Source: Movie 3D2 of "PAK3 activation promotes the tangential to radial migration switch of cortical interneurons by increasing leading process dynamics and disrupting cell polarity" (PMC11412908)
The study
The authors express PAK3 variants with altered kinase activity in mouse embryonic interneurons from the medial ganglionic eminence (MGE), and test how PAK3 kinase activity affects their shape, movement and routes in the developing cortex.

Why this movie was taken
It is one of three matching movies (eGFP control, PAK3-ca, PAK3-kd). An E13.5 MGE explant was electroporated with eGFP-PAK3-ca, a constitutively active kinase mutant (T421E), and grafted in the lateral cortex, at the pallium/subpallium boundary, of a wild-type E14.5 coronal forebrain slice. Single greyscale panel: the bright signal is the eGFP tag, so only electroporated grafted cells are labelled; host cells are not. Live epifluorescence macroscope imaging, shown as a projection of the recorded stack. One frame every 10 min, clock printed at top left (00:00 to 10:10 h). No scale bar or layer labels in the frames shown.

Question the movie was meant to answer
Where, in which directions and how steadily do cells expressing active PAK3 move in the cortical slice?

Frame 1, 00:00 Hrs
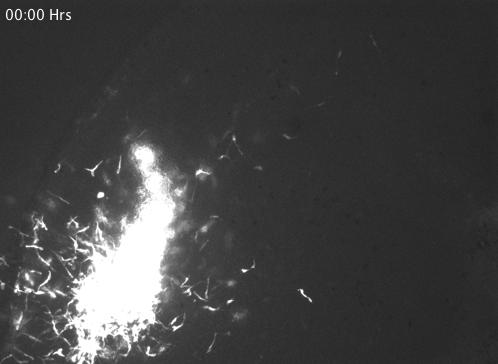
The graft is a piece of MGE, the ventral source of most cortical interneurons, placed at the gateway they normally cross into the cortex. In other work, a migrating MGE interneuron extends a leading process that branches; one branch stabilises, the centrosome and Golgi enter a swelling ahead of the nucleus, and actomyosin contraction behind the nucleus is thought to push it forward in a jump (PMC4396449). Tangential streams form in the marginal zone and in the deep intermediate/subventricular zones, and cells later turn into the cortical plate. PAK3, a Rac/Cdc42 effector acting on the cytoskeleton, is normally kept low during migration by Dlx1/2. The T421E mutant holds its kinase on, so the movie asks whether cells can still polarise, advance and choose routes.

Migration out of the graft began before recording: eGFP-PAK3-ca cells already surround the explant, which is too saturated to resolve individual cells. They crowd the strip between graft and slice edge, probably superficial cortex including cortical plate. On the deep side cells are sparser, and a thin scatter of faint ones already lies far toward the medial cortex. Many have short, bent or forked processes, including a clear Y-shaped cell, and on the crowded flank neighbours point in different directions. One compact, rounded cell lacks visible processes. A single frame cannot show whether any are moving.

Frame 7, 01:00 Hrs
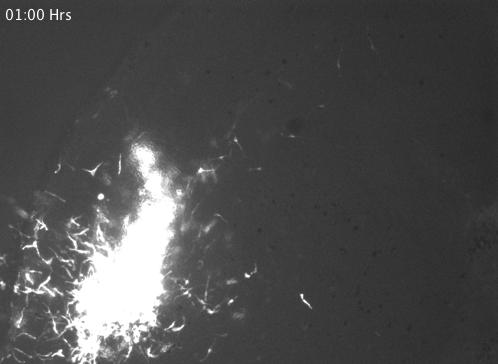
Active PAK3 has left these cells able to remodel, but over this hour few convert that into travel. On the crowded flank most cell bodies stay within a fraction of a body length of where they began. In other work control MGE interneurons average about 55 µm/h and pause only about half an hour between nuclear jumps (PMC7642122), so a normal pause is unlikely to explain the whole population; in the matching eGFP movie, labelled cells also shift much farther per hour. The Y-shaped cell holds its position while its lower stub shortens and the arm toward the slice edge lengthens. Near the slice edge a bar-shaped cell comes to look forked, as it bends or meets a neighbour's process.

Movement is not abolished. The isolated deep cell gathers its mass at one end, and both its ends creep the same way, deeper and ventrally, by roughly a third of its length. A far, faint cell instead passes its bright mass back along its process toward the graft, so not every body shift is an advance.

Probably, sustained kinase activity lets protrusions keep forming but disturbs branch selection or the actomyosin contraction that moves the nucleus. The rounded cell stays round and immobile, so it may be unhealthy.

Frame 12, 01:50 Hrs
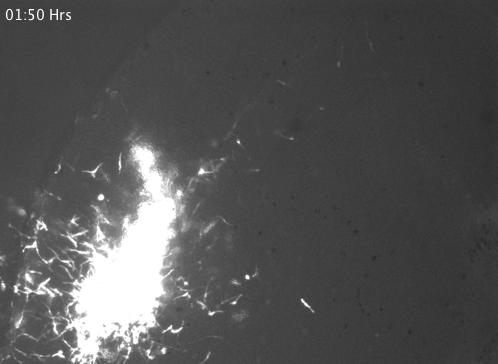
Most active-PAK3 cells keep remodelling in place, so the shortage of travel seen in the first hour now extends to nearly two, well beyond a usual pause between nuclear jumps. Between the graft and the slice edge, the Y-shaped cell keeps its arms and its place, and the crowded flank forms no outward-moving front.

Protrusions still change. On the graft's deep side, a large cell's sideways process gives way to an oblique one, although a neighbour may overlap it. Below, another cell lengthens its process with little body displacement. This fits continued actin-driven extension that is poorly coupled to nuclear advance, though neither actin nor nuclei are labelled.

The isolated deep cell is a slow exception. It spreads its mass along its thin process and keeps creeping deeper and ventrally, with both ends moving farther than the tissue drifts, so this is displacement of the cell and not only reshaping.

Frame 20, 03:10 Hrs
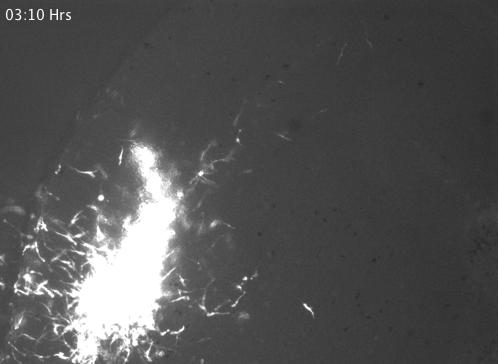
Active-PAK3 cells can still drop one branch in favour of another, even though most bodies stay near where they were. The Y-shaped cell gradually loses its graft-facing upper arm while its opposite arm lengthens toward the slice edge, becoming nearly bipolar; its body has only just begun to shift the same way. This weakens the earlier suggestion that branch selection is generally disturbed.

Across the crowded flank, processes that pointed in many directions are becoming more nearly parallel, running from graft toward slice edge, which suggests the cells are taking a common, roughly radial axis without yet advancing together. The large cell on the graft's deep side gains a spray of processes around a fixed body, though overlapping neighbours may add to it. Deeper, cells lengthen until their processes nearly meet end to end, without clear evidence that they contact.

Some travel occurs. The bar-shaped cell beside the graft slides about half a body length along its axis. One of the farthest cells draws its body up into the process that points toward medial cortex, a true advance of a similar size. The isolated deep cell bends and still creeps. These moves are few and form no dense stream.

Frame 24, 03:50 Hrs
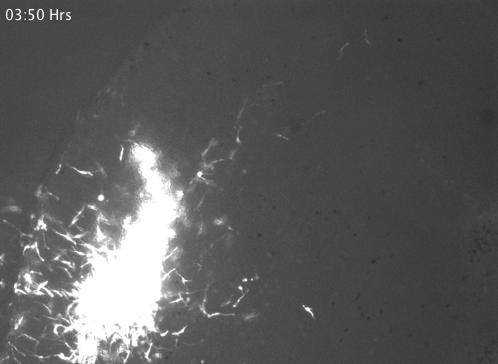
Active-PAK3 cells continue to rearrange processes, but a few now convert a chosen axis into slow travel. The former Y-shaped cell loses the last trace of its fork and is bipolar; at the same time its mass glides nearly half a body length toward the slice edge as its rear draws in. Branch loss and body movement are therefore coupled in this cell, as a smooth glide and not a sharp jump. On the deep side, an elongated faint cell slides along its process toward medial cortex, and one of the farthest cells keeps advancing the same way.

On the crowded flank, most bodies stay put while a process gradually fills the gap between two neighbours. On the deep side of the graft, another cell becomes joined to a process at the graft edge. Either could be real contact or overlap in the projection.

The L-shaped cell straightens one arm away from the graft, and a faint cell near its tip moves about a third of a body length the same way. Nearby bright beads look more separate, suggesting varicosities or possibly a fragmenting process. The isolated deep cell and the rounded cell nearly hold position.

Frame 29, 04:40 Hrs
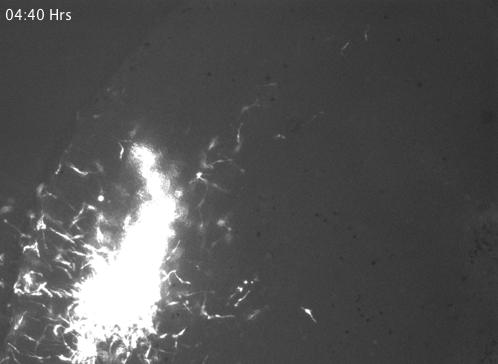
Several active-PAK3 cells now advance, so the shortage of travel is a slow rate and not a block. The former Y-shaped cell keeps its front in place while its rear closes up, carrying its mass another half body length toward the slice edge; since it began to lose its graft-facing arm it has moved about a full body length. Above the graft's deep side, the elongated faint cell condenses into a bright body that slides along its process, turns toward medial cortex and puts out a new forked process ahead.

The star-shaped cell on the graft's deep side holds its body still. What looks like one of its processes lengthening deeper into the cortex acquires its own bright swelling, so it may be a second cell pulling out from beneath the first. At the lower graft edge, a cell loses its terminal fork and becomes one smooth process without moving.

The L-shaped cell thins and shortens its upright arm without a clear advance, while the faint cell beyond it edges farther from the graft. One of the farthest cells gathers into a straight rod and shifts slightly outward. The isolated deep cell concentrates its mass toward its middle, almost in place.

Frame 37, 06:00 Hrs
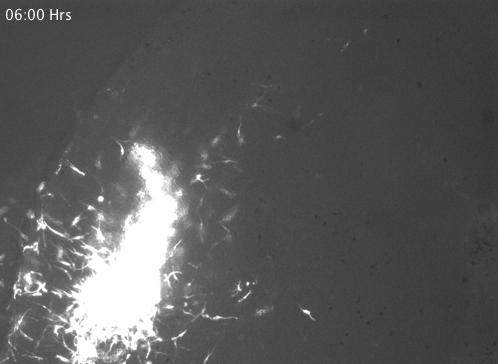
Active-PAK3 cells behave in two ways on the graft's deep side: some withdraw and replace protrusions around a fixed body, while others leave. The apparent long reach of the star-shaped cell separates from it at about 05:20 and moves off deeper as a spindle, so it was another cell and not a process that failed; the star keeps only short arms. Above, the faint cell that had turned toward medial cortex advances another half body length, halts by about 05:40 and holds two new branches ahead of its body, as a migrating interneuron does between moves.

At the graft's deep edge, a cell with one long, wavy process loses its outward reach within about 40 minutes, then carries several short, curved branches. Poor persistence of a leading process may therefore limit some cells; elsewhere, active PAK speeds adhesion turnover, which could contribute.

On the crowded flank, two neighbours that looked joined separate as one shortens into a compact spindle, arguing against lasting contact. The L-shaped cell loses its upright arm, and the faint cell beyond it moves half a body length outward. Farther up, a stretched cell gathers into a spindle behind its forked neighbour. The isolated deep cell, the former Y-shaped cell and the rounded cell stay put.

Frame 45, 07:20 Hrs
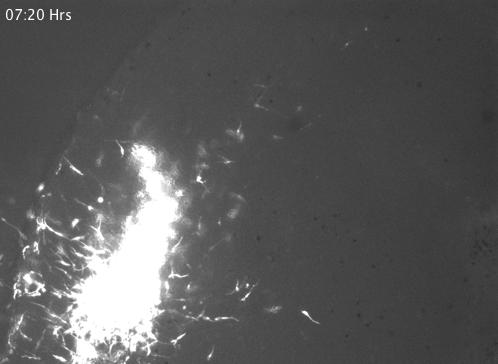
Several active-PAK3 cells on the deep side now advance within the same interval, so nuclear movement is working in them. Above the graft, the stretched cell that had gathered into a spindle slides steadily more than a body length outward, until it lies beside or over its forked neighbour. The spindle that left the star-shaped cell goes nearly a body length deeper, and the faint cell beyond the L-shaped one moves about as far. These cells head deeper or toward medial cortex, as a loose, sparse file and not a packed stream.

At the graft's deep edge, the cell with several curved branches prunes them to a short arm and a straighter process pointing away from the graft, while its body stays put. It can select an axis, so in such cells the fault probably lies in stabilising it or coupling it to body movement.

At the dorsal tip of the graft, a blurred cell moves out by about half a body length. On the crowded flank, one cell extends a fine process toward the slice edge with its body still, and no outward front forms. The isolated deep cell lengthens its thin process away from the graft without following it, and the former Y-shaped cell holds the place it reached earlier.

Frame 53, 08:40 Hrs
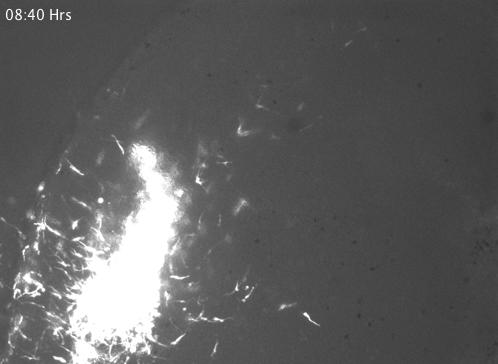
Active-PAK3 cells keep advancing in small numbers on both sides of the graft, among many that only remodel. On the deep side, the sliding spindle does not stop at its forked neighbour: a faint tip emerges on the far side at about 08:00 and grows into one arm of a wide V, so the spindle is most likely passing over or under the other cell. The spindle that left the star-shaped cell slows and meets a second cell that has climbed toward it. The faint cell beyond the L-shaped one moves another half body length and becomes a tapered spindle with its process pointing ahead; it also sharpens, so it may be changing depth.

On the crowded flank, the cell with the fine process toward the slice edge now follows it: its body leaves its place beside the rounded cell and moves about half a body length along that process. This is the ordinary order, process first and body second.

At the graft's deep edge, the recently pruned cell loses its remaining side arm and becomes nearly straight, yet its body stays put, so choosing an axis is not always enough. At the top of the graft, a cell swaps a sideways arm for one straight process. The beaded chain beside the graft shortens at its outer end. The isolated deep cell and the rounded cell remain in place.

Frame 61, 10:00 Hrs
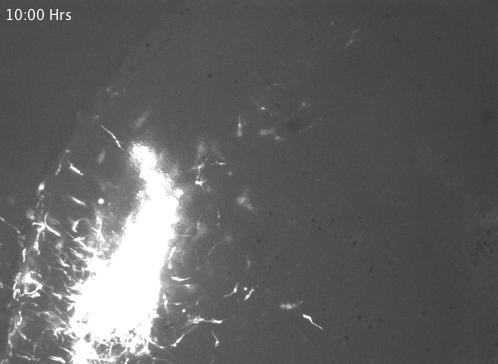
One active-PAK3 cell has now sustained its travel across hours, past a neighbour. The wide V separates within about 20 minutes: the upright cell stays behind while the other arm leaves as a short, blurred spindle, ending about a body length or more deeper in the cortex. Its blur and course match the spindle that slid in earlier, so it is most likely the same cell, having covered two to three body lengths since about 06:00.

Movement continues on the superficial side too. On the crowded flank, the cell that followed its process goes another half body length toward the slice edge. At the top of the graft, a cell steadily lengthens its straight process toward the slice edge and its body creeps about half a body length the same way.

Other cells pause or only remodel. The tapered cell lingers near the isolated deep cell, which lengthens its process slightly without moving its body. The triangle of signal farther up is where two cells have met, so overlap explains it better than re-branching. A cell at the lower graft edge extends a long process that meets or overlaps its neighbour. A compact cell on the flank curls into a hook, and no collective outward front forms. Probably, protrusion and body movement are coupled, but slowly and in only some cells.

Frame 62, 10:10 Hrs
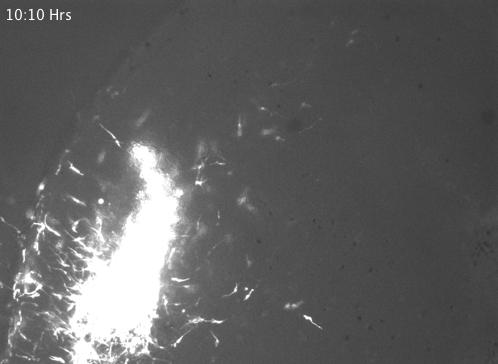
Active-PAK3 cells barely change over this last ten minutes, as expected of a slow population. The hooked cell on the crowded flank, the cell with the long process at the lower graft edge, the isolated deep cell and the rounded cell all keep their shape and place. The faint tapered cell near the deep cell looks slightly shorter at its graft-facing end while its outer tip stays put. That could be the start of rear retraction, but one frame of a blurred cell cannot show it.

Over the ten hours, these cells kept growing, pruning and redirecting processes. Many bodies stayed near the graft, but a minority travelled one to about three body lengths: toward the slice edge on the crowded flank, and deeper or toward medial cortex on the other side, as a sparse file. The matching eGFP cells shift about four times as far per hour, and kinase-dead cells nearly as far as eGFP cells, so the slowness probably reflects kinase activity, although each is a single movie. Sustained activity therefore spares protrusion, branch choice and some body movement; probably it lowers how often or how far a chosen process leads to nuclear advance. Nuclei and motors are unlabelled.

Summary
MGE interneurons normally cross into the cortex by extending a branched leading process, keeping one branch and moving the nucleus after it. With PAK3 kinase held on, these grafted cells kept up the protrusive part of that cycle but travelled slowly. At 00:00 they already surrounded the graft, mostly between it and the slice edge. By about 04:40 the crowded flank had become more parallel, pointing from graft to edge, and the Y-shaped cell had lost its fork and glided a body length toward the edge. From about 03:00 a minority on the deep side advanced: one faint cell moved toward medial cortex and stopped to branch (about 03:00–05:40), a spindle left the star-shaped cell (04:40–08:00), and another slid up to a neighbour and most likely past it (06:00–10:00). The isolated deep cell crept about a body length by 04:40, then stopped.

Many other cells, including the pruned one at the graft's deep edge, only remodelled. Active PAK3 probably weakens, but does not abolish, the link between process choice and body movement.

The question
Largely answered. Active-PAK3 cells occupy two territories: a crowded superficial strip between graft and slice edge, probably including cortical plate, and a sparse deep group extending toward medial cortex, with little between or beyond (00:00 and 10:10). Superficial cells that move head toward the slice edge; deep cells mostly head deeper or toward medial cortex, as a loose file, while the isolated deep cell went deeper and ventrally. Movement is unsteady: long stationary periods, slow creep and advances of one to about three body lengths.

The matching eGFP cells fill the cortical wall and shift about four times as far per hour; kinase-dead cells nearly match eGFP cells in movement. This supports kinase activity as the cause of the slowness, with one movie each and different cell densities. The movie cannot assign layers, give calibrated speeds or follow cells inside the saturated graft.

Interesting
1. Pruning with and without advance. The Y-shaped cell moved as it lost its arm (02:30–04:40), but the cell at the graft's deep edge simplified to one axis and stayed put (06:00–10:10). Branch choice and nuclear movement may be separable. Fairly sure of both sequences, unsure of the mechanism. Test by imaging centrosome, nucleus and myosin II in eGFP and PAK3-ca cells, scoring advances after each branch loss.

2. A radial flank beneath a row at the edge. Flank cells near the graft grew more parallel, pointing toward the slice edge, mostly by 04:40, and by 10:10 some edge cells lie along the surface. This could be invasion of the cortical plate followed by turning, or confinement by the surface; eGFP cells also line the edge. Fairly sure of the alignment, unsure that edge cells turned. Test with layer markers, tracking and CXCL12/CXCR4 blockade.

3. Faint cells do much of the long travel. Several of the larger displacements belong to dim cells on the deep side; one of the farthest moved outward mostly between 01:50 and 04:40. Lower PAK3-ca expression might permit travel, or depth may simply dim them. A guess. Test with a co-expressed reference fluorophore, confocal stacks and inducible expression, relating dose to speed.

